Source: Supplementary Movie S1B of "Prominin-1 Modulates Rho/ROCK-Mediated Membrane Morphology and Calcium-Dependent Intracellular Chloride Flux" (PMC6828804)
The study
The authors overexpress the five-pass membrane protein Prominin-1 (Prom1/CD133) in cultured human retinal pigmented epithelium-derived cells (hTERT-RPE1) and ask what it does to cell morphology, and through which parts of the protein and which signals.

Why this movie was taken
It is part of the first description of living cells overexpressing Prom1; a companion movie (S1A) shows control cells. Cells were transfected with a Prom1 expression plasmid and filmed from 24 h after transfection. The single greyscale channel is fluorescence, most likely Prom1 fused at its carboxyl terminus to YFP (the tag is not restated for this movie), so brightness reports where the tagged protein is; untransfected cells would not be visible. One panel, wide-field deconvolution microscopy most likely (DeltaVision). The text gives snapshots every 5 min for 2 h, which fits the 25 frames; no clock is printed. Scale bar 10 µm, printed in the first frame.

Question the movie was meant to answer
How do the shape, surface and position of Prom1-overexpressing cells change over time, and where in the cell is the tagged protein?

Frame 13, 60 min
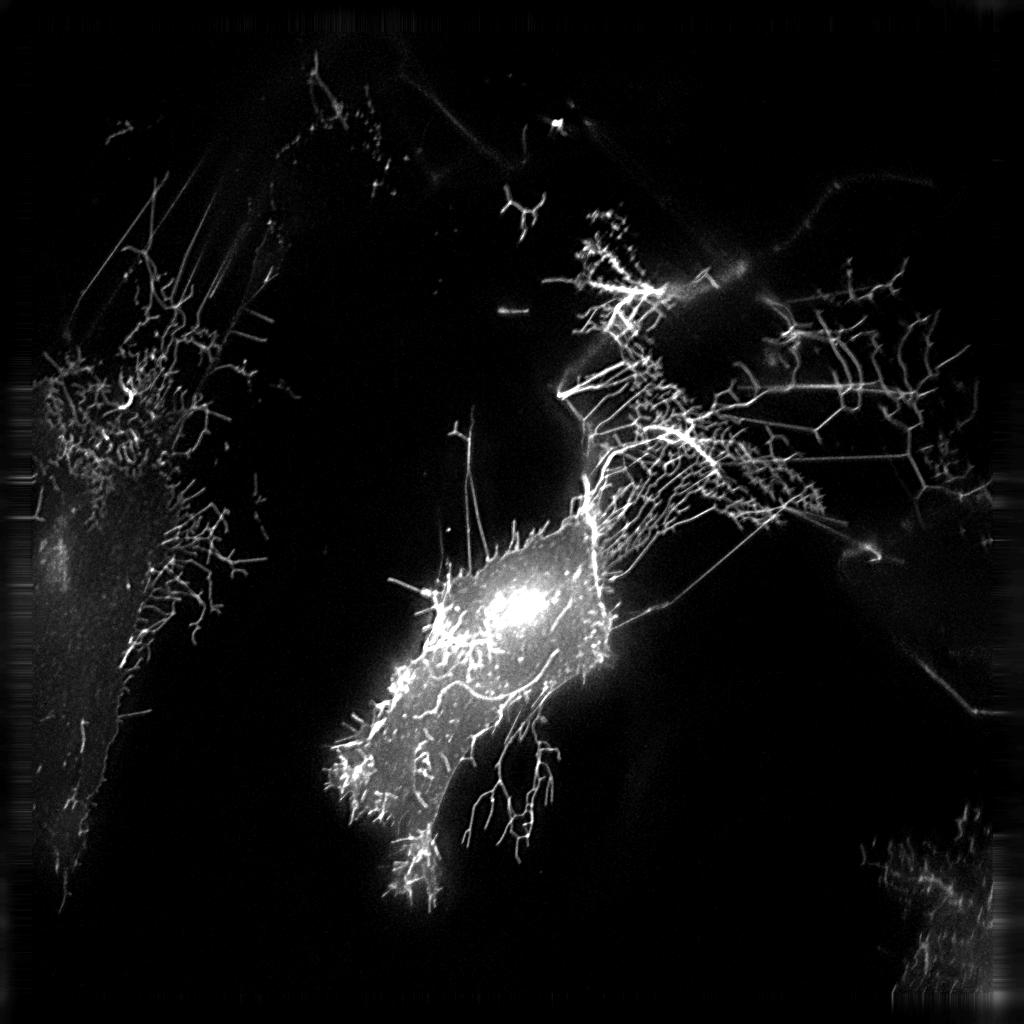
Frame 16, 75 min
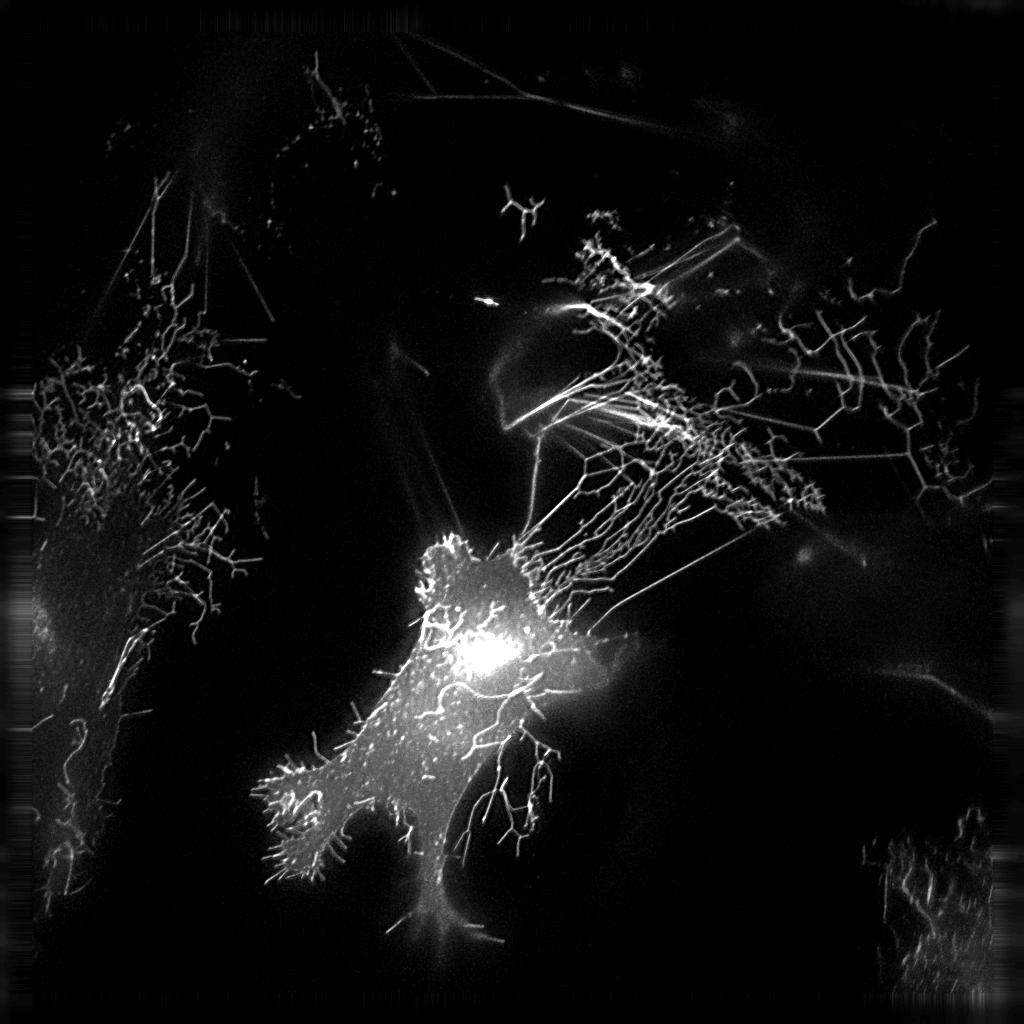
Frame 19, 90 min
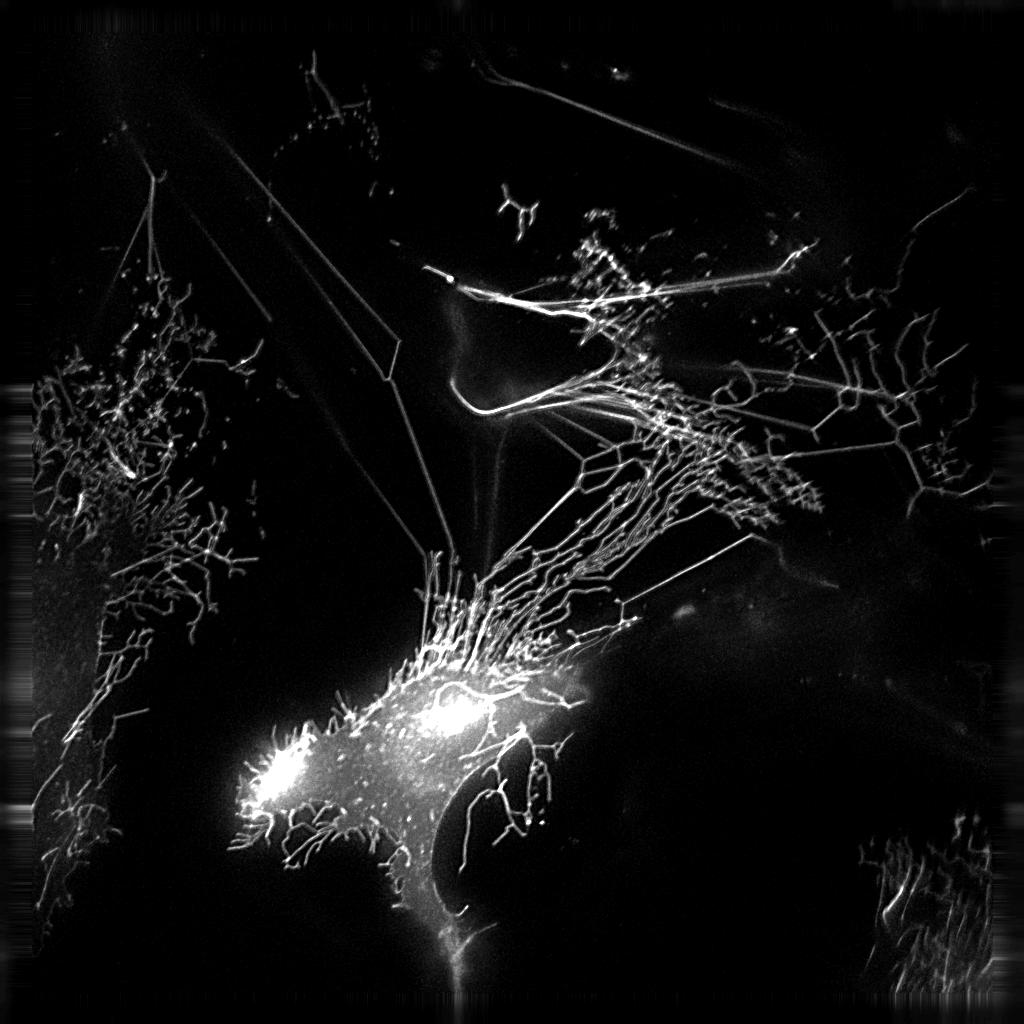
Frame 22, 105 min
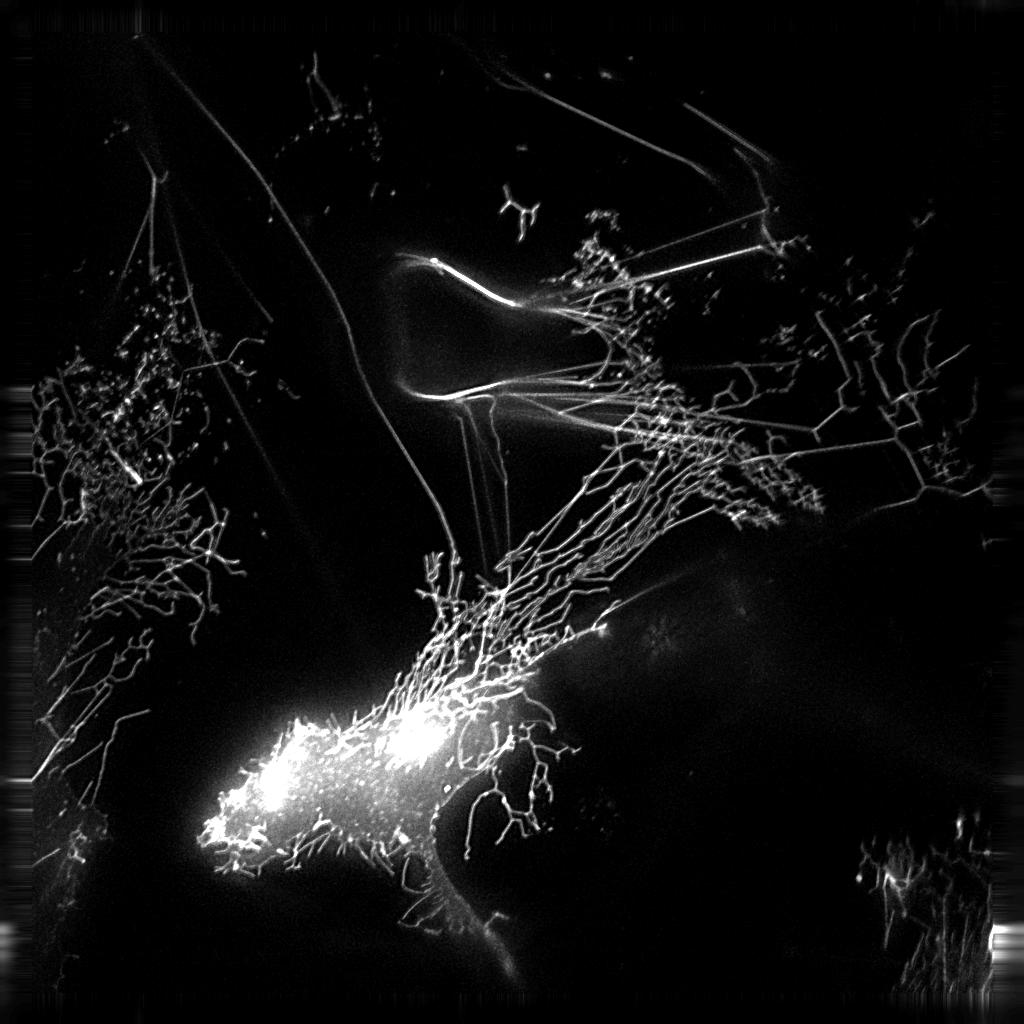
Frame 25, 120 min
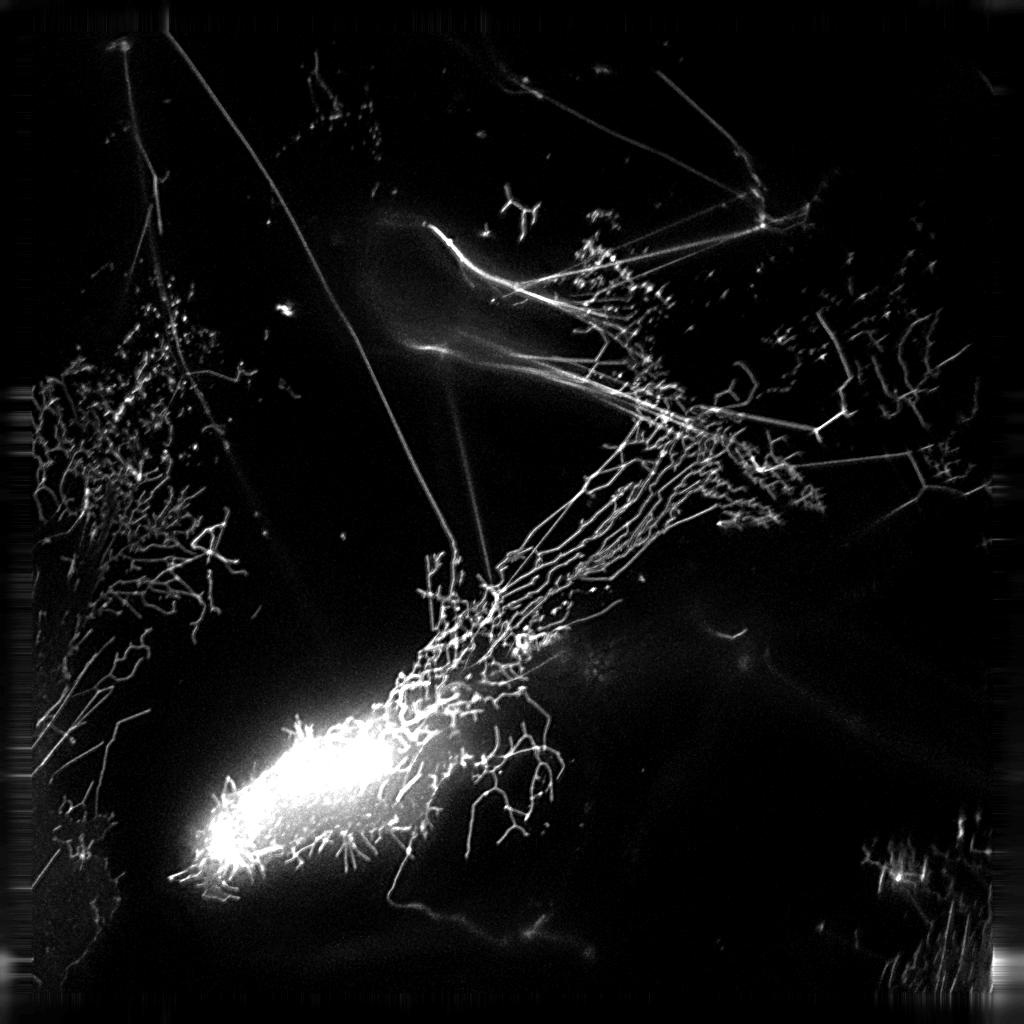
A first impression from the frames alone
An almost unlabelled cell appears to gather another cell's Prom1 fibres into two cables framing its own edge. Seen: fan fibres that had been separate are drawn from about 60 min into two bright, taut bundles. From about 85 min these flank a faint cell-like outline, which moves away from the fan until 120 min. The lower bundle bends smoothly around the outline and does not simply run straight to a point. Inference: a dim or untransfected cell hooks, bundles and carries fibres left by a Prom1 cell, so the remnants become mechanical links between cells. Alternatives are a weakly expressing cell pulling its own retraction fibres, or fibres passively displaced by a cell crawling under or over them. Label along the outline could be transferred Prom1, the cell's own weak expression, or blur from the bundles.

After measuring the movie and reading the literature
A dim cell seems to sweep up fibres
In one field, a nearly unlabelled body moves through the membrane fibres left by one Prominin-1 cell while the fibres collect into two cables along its sides (one event), and a second dim body appears to catch a fibre end and carry a bright spot (one event).

No transmitted light, second label or z-stack exists here, so the tests that would show a second cell and prove that it holds the fibres cannot be run. What follows rests on one cable event and one related capture, in one field.

The central Prominin-1 cell retreats down and left, leaving an anchored fan of fibres. From 55-60 min a body with almost no label pushes through the fan from right to left. Fibres are drawn to a point, then gather into a lower cable (65 min) and an upper one (75-80 min) flanking a cup-shaped outline, earlier than the reader stated.

The front advances 29-31 µm between 65 and 120 min, 0.55 µm per minute, while the outer fan hardly moves. Each cable holds several times the label of an isolated fibre. At 85-95 min the interior is close to background, and the labelled soma is elsewhere. The simplest inference is a separate, untransfected cell.

Several measurements do not help. Counts of fibres crossing a fixed column rose rather than fell. The interior is above background before and after 85-95 min. Background along the path rises and falls before reaching zero. Fibres are lost on the path late on, but fibres off it had also shortened earlier. The front ridge, worth roughly 1.5-5 fibres, dims by half between 80 and 100 min, so it may be looped fibres, transferred membrane or the cell's own weak label.

Adhesion is the favoured but unproven mechanism. The lower cable bends round the corner into the ridge, and a strand to the Prominin-1 cell moves with the edge. In the second event, at lower right, a hazy body's front meets a fibre end at 55 min; the end clumps into a spot that travels about 37 µm with the body by 95 min. The spot's brightness varies more than twofold, and on top of the body cannot be told from inside it. Passive deflection remains a serious rival for the cables.

Three other movies cannot test repetition. Whether Prominin-1 matters is untested: no crossing through control fibres was seen.

The source paper prints these frames in Fig 1D without marking the cables; the passages read discuss only front and rear fibres. The nearest paper opened, PMC10431708, shows cells adhering to, following and engulfing fibroblast membrane tracks; migrasome uptake is also known. What is left as new is one event of fibres swept into flanking cables, a possible mechanical variant of a known interaction.

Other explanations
1. A lobe of the Prom1 cell, or a weakly expressing cell with its own retraction fibres: 0.17. For: interior haze at frames 15-17 and 22-25; a strand joins the cup to the Prom1 cell. Against: near-background interior at frames 18-20; cables run into the labelled cell's anchored fan; soma moves elsewhere.
2. A cell only deflects fibres by crawling under or over them, with no adhesion: 0.35 as sole mechanism. For: the front is defocused, so fibres may be lifted over the body. Against: strand end moves with the edge; in the second event a fibre end is clumped and carried.
3. Ridge is blur from the cables: under 0.1. Just behind the ridge, between the cables, signal is near background at frames 18-20.
4. Ridge is transferred or own membrane label, or looped defocused fibres: not separable. Slight preference for looped fibres (0.5), as the cable bends into it; its falling integral does not help.
5. Drift, focus or display artefact for the whole event: under 0.03, as the fan is fixed. Focus and brightness vary between frames, so intensity trends are weak evidence.

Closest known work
Nearest: PMC10431708 (opened in part). Fibroblasts leave anchored membranous tracks originating from retraction fibres; cancer cells adhere to them, follow them, pinch and engulf them, and tracks disappear beneath them. Same: a second cell contacts and removes another cell's anchored tubules. Different: no sweeping into flanking cables in the parts read. Left as new: one event of fibres gathered into two cables on the flanks of a passing dim body.
PMC11473597 (opened, passages): migrasomes left behind are engulfed by neighbours; vesicles, not rearranged fibres.
PMC10967083 (opened, passages): CD133 exchanged by tunnelling nanotubes; cites the source paper for rear fibres.
PMC11352285 (abstract opening only): migrasomes in RPE cells.
PMC6828804: source, opened.

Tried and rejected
The first edge tracker jumped to another fibre; replaced by a search constrained by eye. Registration on a Y-shaped fragment gave false 20-30 px jumps as moving fibres entered the window; by eye the fragment stays put, so the fan was used. Column peak counts came out against simple merging; cable frequency of peaks depends on fraying near the fan, so the cable/single-fibre integral is used, but the count result stands as unfavourable. Interior haze as evidence for label transfer was rejected: focus, shape and cable glow change too. Path background was kept only for its final zeros, being non-monotonic.

